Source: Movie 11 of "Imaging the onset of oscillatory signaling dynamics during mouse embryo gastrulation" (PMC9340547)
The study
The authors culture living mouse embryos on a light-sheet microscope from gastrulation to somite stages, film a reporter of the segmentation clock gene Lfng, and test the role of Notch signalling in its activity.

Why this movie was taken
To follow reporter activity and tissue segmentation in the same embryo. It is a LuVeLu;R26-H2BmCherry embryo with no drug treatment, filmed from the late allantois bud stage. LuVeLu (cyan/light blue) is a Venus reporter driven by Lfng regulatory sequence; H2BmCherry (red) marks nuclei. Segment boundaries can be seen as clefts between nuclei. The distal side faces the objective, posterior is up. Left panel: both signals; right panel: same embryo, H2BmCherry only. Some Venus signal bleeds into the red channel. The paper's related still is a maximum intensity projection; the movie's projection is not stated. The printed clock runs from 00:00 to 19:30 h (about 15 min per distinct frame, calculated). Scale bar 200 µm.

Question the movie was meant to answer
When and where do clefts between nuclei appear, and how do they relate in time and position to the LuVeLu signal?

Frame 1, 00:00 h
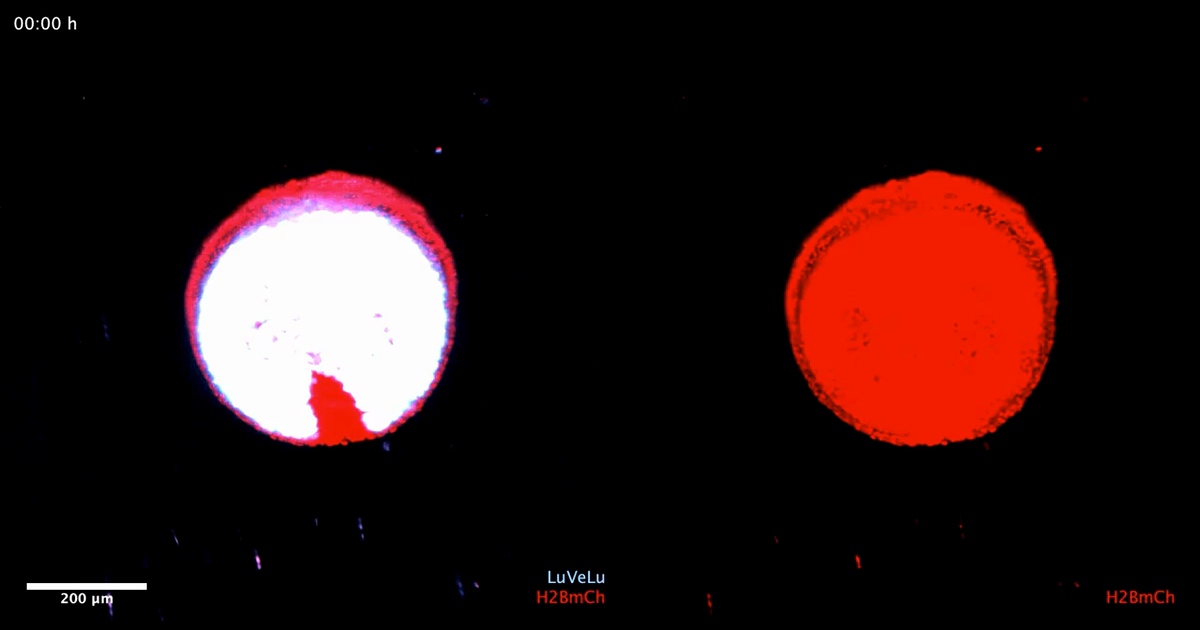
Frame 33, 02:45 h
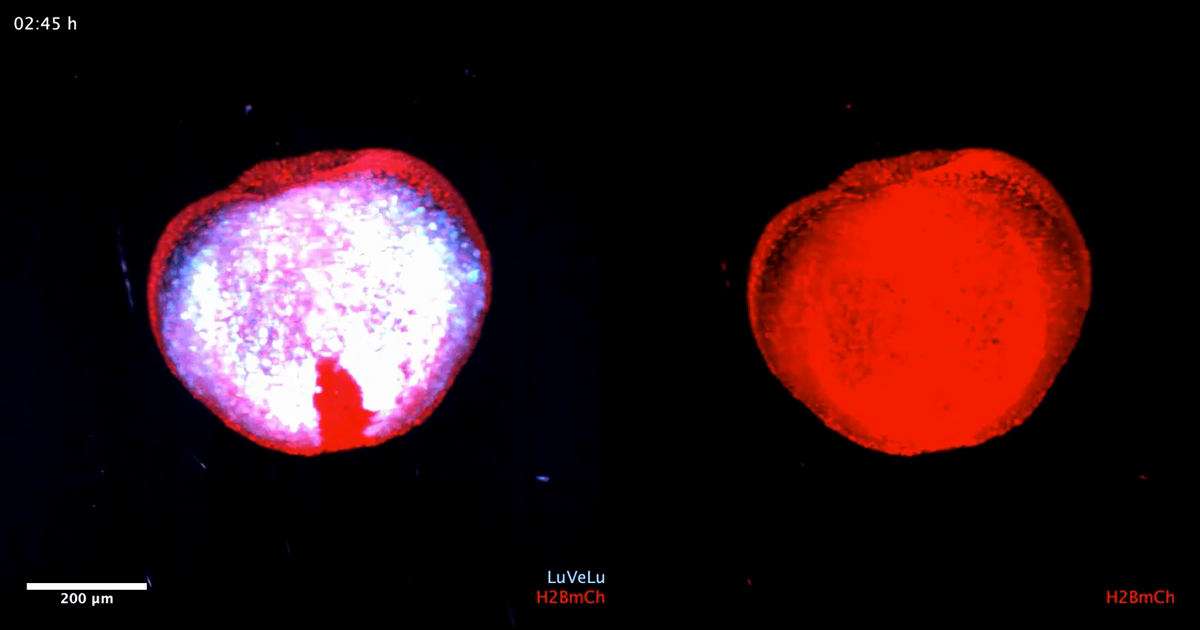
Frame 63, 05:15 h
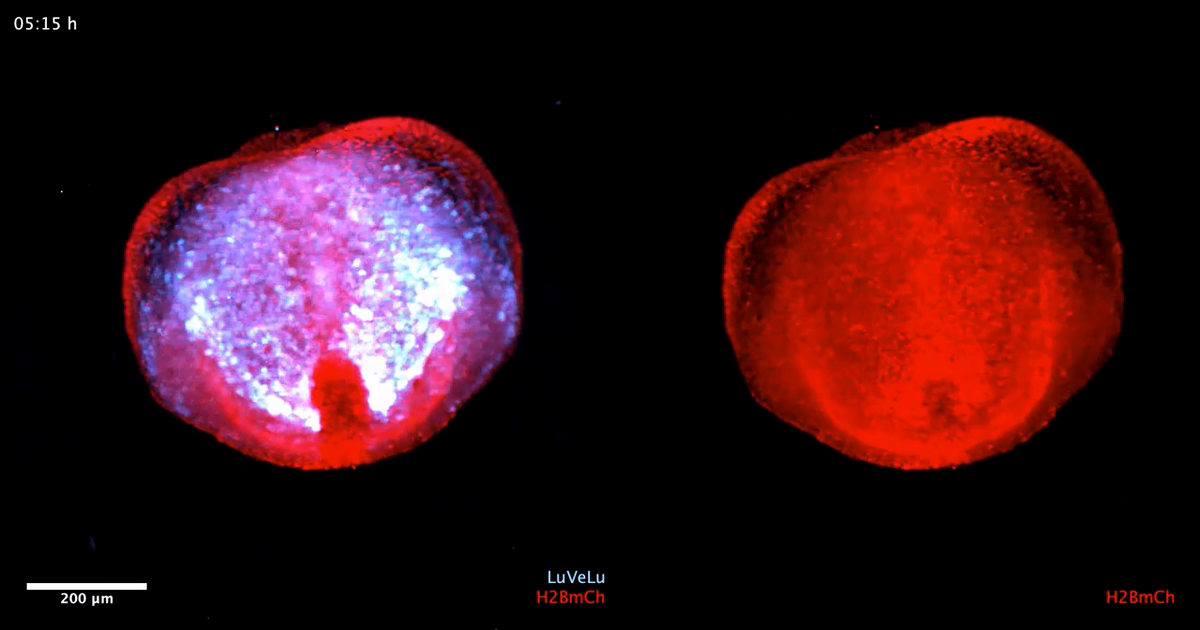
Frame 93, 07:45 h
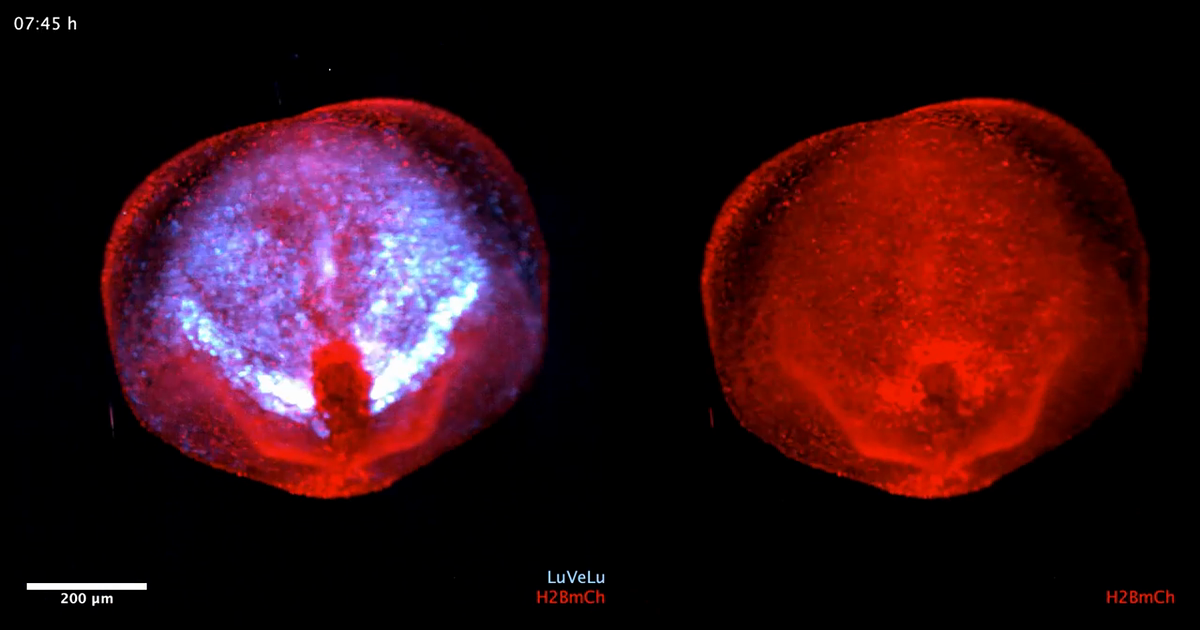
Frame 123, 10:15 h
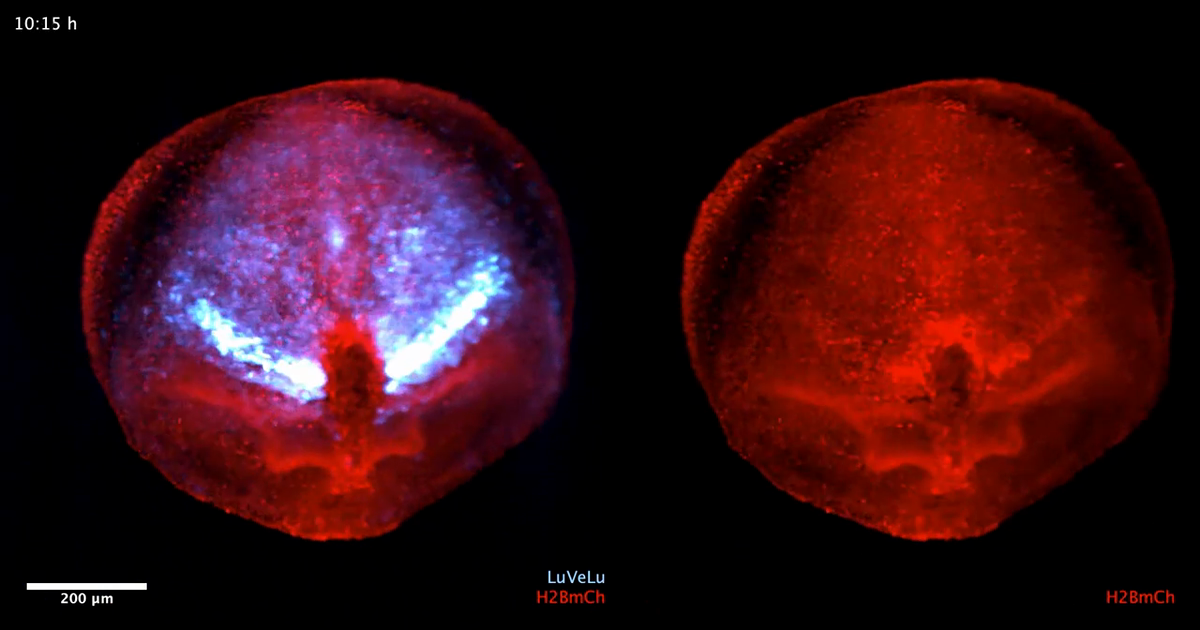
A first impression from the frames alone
LuVeLu turns off as a cell-by-cell mosaic at first, while later pulses look spatially coherent. From about 00:30 to 05:00 h bright and dim cells lie intermingled, and the first pulse returns as scattered bright cells. By 08:15-08:45 h the second pulse is a broad, smoother domain that sweeps and narrows. Inference: neighbouring cells may begin out of phase, or leave the high state independently, and then synchronise. Notch signalling is known to couple clock phases in presomitic cells. Overlap of epiblast and mesoderm in projection, or finer apparent cell size as the tissue deepens, could also produce the mosaic.

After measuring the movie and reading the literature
Early reporter speckle: brightness differences rather than timing
In one mouse embryo, 97% of 806 tissue points dimmed together at the first fully measurable fall of a segmentation-clock reporter, and points brighter than their surroundings tended to stay brighter as the signal rose again, so the early speckle looks mostly like differences in brightness, not cells switching off at different times.

The first reader saw the Lfng reporter go dark cell by cell and return in smoother waves, and proposed that neighbours start out of step and synchronise through Notch. The mosaic exists. Independent switch-off and later synchronisation are not supported.

What cannot be tested comes first. The movie opens at the tail of the pulse with 78% of LuVeLu-positive pixels clipped; beside the node only 30% of the region is unclipped at 3 h. The speckle at 0:30-2:45 is the dimmest places falling below display white. How cells left the high state then is unknown. Only a projection is available, so no cells were segmented and no tissue layer was isolated.

Once measurable, the fall is collective: 97% of 806 tissue-following points fell between 3 and 4 h, against 94% of 991 and 85% of 921 in later declines. A cell running late is brighter than its neighbours while they fall and dimmer while they rise; a level difference keeps its sign. Relative brightness kept its sign across the first reversal (r = 0.45, 246 points) and in three later windows (0.47-0.54, 437-518 points). Synthetic movies with 18-min lags gave negative values, 9-min lags plus fixed levels gave values like the real ones, and zero lag gave about 0.94. Some timing scatter or noise therefore remains, but I infer only about 10 min, with no shrinkage.

Several measurements go the other way. Contrast at matched brightness is unchanged in the middle and bright bins but falls by about a quarter in the dim bin between 5 and 8.5 h. Texture grows slightly coarser. Lag spread relative to shuffled controls is a little tighter later. Contrast falls later in 4 of 5 other movies. So a smoother later look is partly real.

That does not point to Notch. One DAPT embryo shows the mosaic and nearly the same later fall as a control (0.207 to 0.118 against 0.192 to 0.090), and one Hes7 mutant, in a group where the authors see no oscillations, shows the mosaic throughout. Another embryo shows it before the pulse. Timing was not measured in these.

The paper reports a quasi-synchronous pulse and synchronous onset without Notch and plots this embryo as a clipped kymograph (Fig. 4D). Zebrafish work describes the opposite order, synchrony first and salt-and-pepper when Notch fails. What is left is modest: neighbours seem to move together while differing in brightness, through expression or overlap. Raw, unclipped stacks with segmented mesoderm cells would settle it.

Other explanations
1. Neighbours out of phase, later synchronised by Notch: 0.08. For: the speckle; later contrast fall in 4 of 5 other movies (control 0.192 to 0.090, movie 4 0.239 to about 0.11, movie 5 0.145 to 0.097); dim-bin contrast loss; lag-to-null ratio tighter later. Against: positive r at the first reversal, no lower than later ones by any clear margin (0.45 vs 0.47-0.54); fall in contrast also under DAPT (0.207 to 0.118, one embryo); mosaic in Hes7-/-.
2. Cells leave the high state independently before 3 h: 0.15. Cannot be tested in this file because of clipping. Against it only indirectly: 93-97% fall together once measurable.
3. Overlap or number of cells in projection as a contributor to the brightness differences: 0.4. For: paper's still is a maximum projection. Epiblast itself is unlikely: LuVeLu is in streak and mesoderm in optical sections (Fig. 2D).
4. Blur, depth or finer cells as a contributor to the later smoothness: 0.4. For: half-width 6.1 to 7.4 µm in the main movie, contrast falls under DAPT too.
5. Clipping as a contributor to the smooth look of the bright 8:15-8:45 domain: 0.6. Only 29-39% of the flanking region is bright enough and unclipped at 8.5-9 h.

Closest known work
Nearest: PMC9340547 (source, opened). Same: collective pulse and synchronous onset without Notch, at tissue level. Left as new: only a neighbour-scale estimate in one embryo.
PMC4752819 (opened at passages): randomised mouse PSM cells with LuVeLu synchronise after 5-6 h in a Notch-dependent way, with individual cells still oscillating under DAPT. Differs: re-aggregated culture, not embryo onset.
PMC4654481 (opened at passages): zebrafish; without Notch, cells start in synchrony and drift to salt-and-pepper, the reverse order of the first reader's proposal.
PMC7984840 (abstract only): zebrafish resynchronisation after Notch inhibitor removal.
PMC9250017 (abstract only): her1/her7 cell-to-cell variability in zebrafish; kin to level differences.

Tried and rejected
A first optical-flow run returned nothing and was rerun on a crop. Per-point lag fits explain little (median R2 0.15-0.24) and their spread is close to shuffled controls, 1-12% above null in the three windows up to 5 h and about 20% below it in the two later ones; not used to support my reading, and listed against it. H2B contrast was unusable as a texture control because red is clipped early and carries Venus bleed. Flanking contrast after 12 h (0.41-0.55) was dropped because few pixels remain and stripe edges enter. A positive r could partly come from flow favouring lasting features; the synthetic movies tested this and still gave negative r at 18-min lags, though their SD (0.10-0.14) was below the real 0.155-0.19. Other movies use another colour table, so only within-movie trends are compared. Rbpj-/- movie 9 and knock-in movie 6 were not opened (limit of five).

